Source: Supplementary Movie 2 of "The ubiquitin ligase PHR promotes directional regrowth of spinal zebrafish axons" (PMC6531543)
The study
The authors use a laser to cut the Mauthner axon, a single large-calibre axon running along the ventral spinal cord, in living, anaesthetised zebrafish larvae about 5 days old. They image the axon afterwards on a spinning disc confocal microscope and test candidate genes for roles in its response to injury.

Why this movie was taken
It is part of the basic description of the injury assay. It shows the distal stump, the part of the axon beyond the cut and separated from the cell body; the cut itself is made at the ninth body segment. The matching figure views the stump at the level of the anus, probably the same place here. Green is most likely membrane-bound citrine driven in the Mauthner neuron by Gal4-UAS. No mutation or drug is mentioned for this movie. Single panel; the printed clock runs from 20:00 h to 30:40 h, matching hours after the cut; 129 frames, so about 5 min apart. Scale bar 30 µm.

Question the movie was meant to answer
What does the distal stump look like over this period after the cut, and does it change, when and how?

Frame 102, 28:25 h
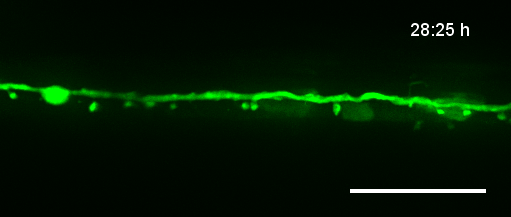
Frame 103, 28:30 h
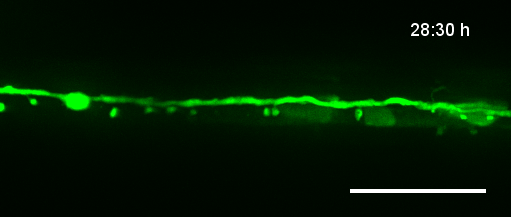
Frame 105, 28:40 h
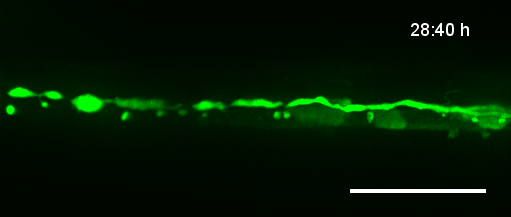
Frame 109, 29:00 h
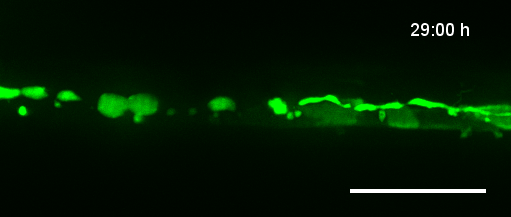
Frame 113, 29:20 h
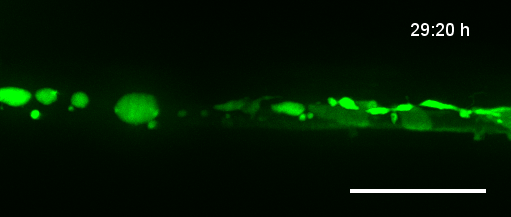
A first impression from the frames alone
After hours of thinning, the fusing fragments appear to gain volume, reversing shrinkage into swelling. Seen: at 28:40 the bead is about 6 by 4 µm and the dim fragment roughly 11–15 µm long and about 2 µm thick. Their fused product is about 10 by 7 µm at 29:20 and about 8.5 µm across at 29:25. Treating them as round in cross-section, the source pieces total about 100 µm³ and the product about 250–320 µm³, so it cannot be made by merging alone. The product is also about twice as wide as the intact axon at 20:00. Inference: sealed fragments probably take in water once ion gradients fail, unfolding membrane packed during thinning. This would suggest a switch from volume loss to volume gain near fragmentation, and overswelling could cause the later collapse. A single plane makes the volume estimate rough.

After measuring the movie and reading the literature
Severed nerve fibre pieces appear to swell
As a cut zebrafish nerve fibre breaks up, four of seven pieces that could be followed, including two that merge, look larger within minutes to three quarters of an hour while becoming rounder, but the movie has no depth information, so flat pieces rounding up could give the same picture without any true swelling.

The test that this claim most needs, depth of the pieces, cannot be run on this movie. What follows is about outlines; volumes assume round cross-sections.

After the Mauthner axon is cut, its separated part thins for hours and then breaks up. The first reader proposed that the broken pieces switch to swelling. At 28:40 a bright bead and a dim fragment lie side by side. They thicken while still apart, touch at about 29:00 and merge into a nearly round body by 29:25. Their summed apparent volume rises from 126 to 255 µm³, with ratios of 1.8 to 2.4 across thresholds and 2.3 at half-maximum. About 40% of growth precedes merging, although material drawn in from a retracting tail may explain part of the first step.

Counting all isolated pieces that could be followed, four of seven grow gradually. The clearest is a bead that never merges: 14 to 37 µm³ at steady signal, beside a dot that stays at 8-9 µm³. That rules out focus and gain as the main cause. The fourth case is weak. Two pieces, isolated only late, do not grow.

The seventh piece speaks against swelling. It is flat for four frames, doubles in one five-minute step as it becomes compact, and then stays the same. That is how a thin strap seen edge-on would behave on rounding up. The unfused bead also stops growing once round, and its calculated surface nearly doubles, so either its depth was hidden or membrane unfolded. Surface was steady only in the merging pair at one threshold; I do not keep a constant-area rule. On the other side, two beads round up with 10% gain or less, so rounding need not create growth.

Two bodies, the merged one and one further right, grow and then abruptly lengthen, dim or shrink. Bursting, water entry and ion failure are inferences.

The merged body is 1.7 times as wide as the axon at 20:00 but only about 1.3 times its width at 15 h in Fig. 1g, and holds less than that stretch held at 20:00 by my estimate.

The paper reports fragmentation time and extent only. Thinning, enlarging swellings, fragmentation and bursting are already described in cultured mouse axons (also). What is left as new is apparent enlargement of already detached pieces in one live spinal axon. I put a true volume gain at about even odds.

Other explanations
1. Flattened pieces rounding up, no volume change (about 40%). For: one piece doubles in one step as it becomes compact; growth stops at roundness; area of the unfused bead rises at steady signal; pieces 6-7 µm deep at 28:40 would conserve volume, near the axon's 15 h width. Against: every growing piece must lie edge-on; two beads round with little gain. My ribbon test, width against brightness, was weak and partly saturated, so undecided. A depth stack is the missing test.

2. Inflow from neighbours (about 20% as a contributor, under 10% as the whole). For: tail retraction and signal rise at 28:40-28:45. Against: windowed pair signal is 201 to 209 then falls; growth goes on to 29:25 after isolation.

3. Focus, gain, drift or threshold (under 5%). For: field shift and total signal rise at frames 102-103; the bright bead is over half saturated. Against: constant dot; three thresholds and half-maximum agree in direction.

4. Product flattened in the image plane (about 10%). Depth not measured; the near-round outlines argue weakly against it.

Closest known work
Nearest: PMC8612704 (opened; eLife 2021, cultured mouse sensory axons): 'the axon thins and small swellings appear, then the axon swellings enlarge, and finally the axon fragments'; swellings burst, losing GFP and admitting dextran. Same: thinning, enlargement, bursting. Different: culture, and enlargement before fragmentation. Left as new here: apparent enlargement of pieces already detached, in a live spinal axon.

PMC7508847 (opened; Sci Rep 2020): spheroids grow and rupture in cultured injured sympathetic axons.

PMC11581001 (opened; zebrafish lateral line, 2024 preprint): cites calcium-driven osmotic water influx as the thought cause of spheroids; describes shrinking, breakdown and uniform disappearance.

PMC3780720 (opened) and PMC7677840 (opened): beading, thinning and fragmentation; no fragment volume gain in the passages read.

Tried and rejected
Constant-area inflation: rejected as a general rule. A crop in a check cut off the product's bottom; its frame-114 values are discarded. Untrimmed values in a check (130 to 296) include tail and satellite. The width-brightness ribbon test gave -0.25 to -0.42 at frames 33-95 and changed sign by 101-103, with up to 37% of columns saturated: undecided. FWHM failed in some columns (infinite means), so only medians are used. Integrated signal cannot stand in for volume if the movie is a maximum projection. Pieces further right merge with other bright structures and were not counted.

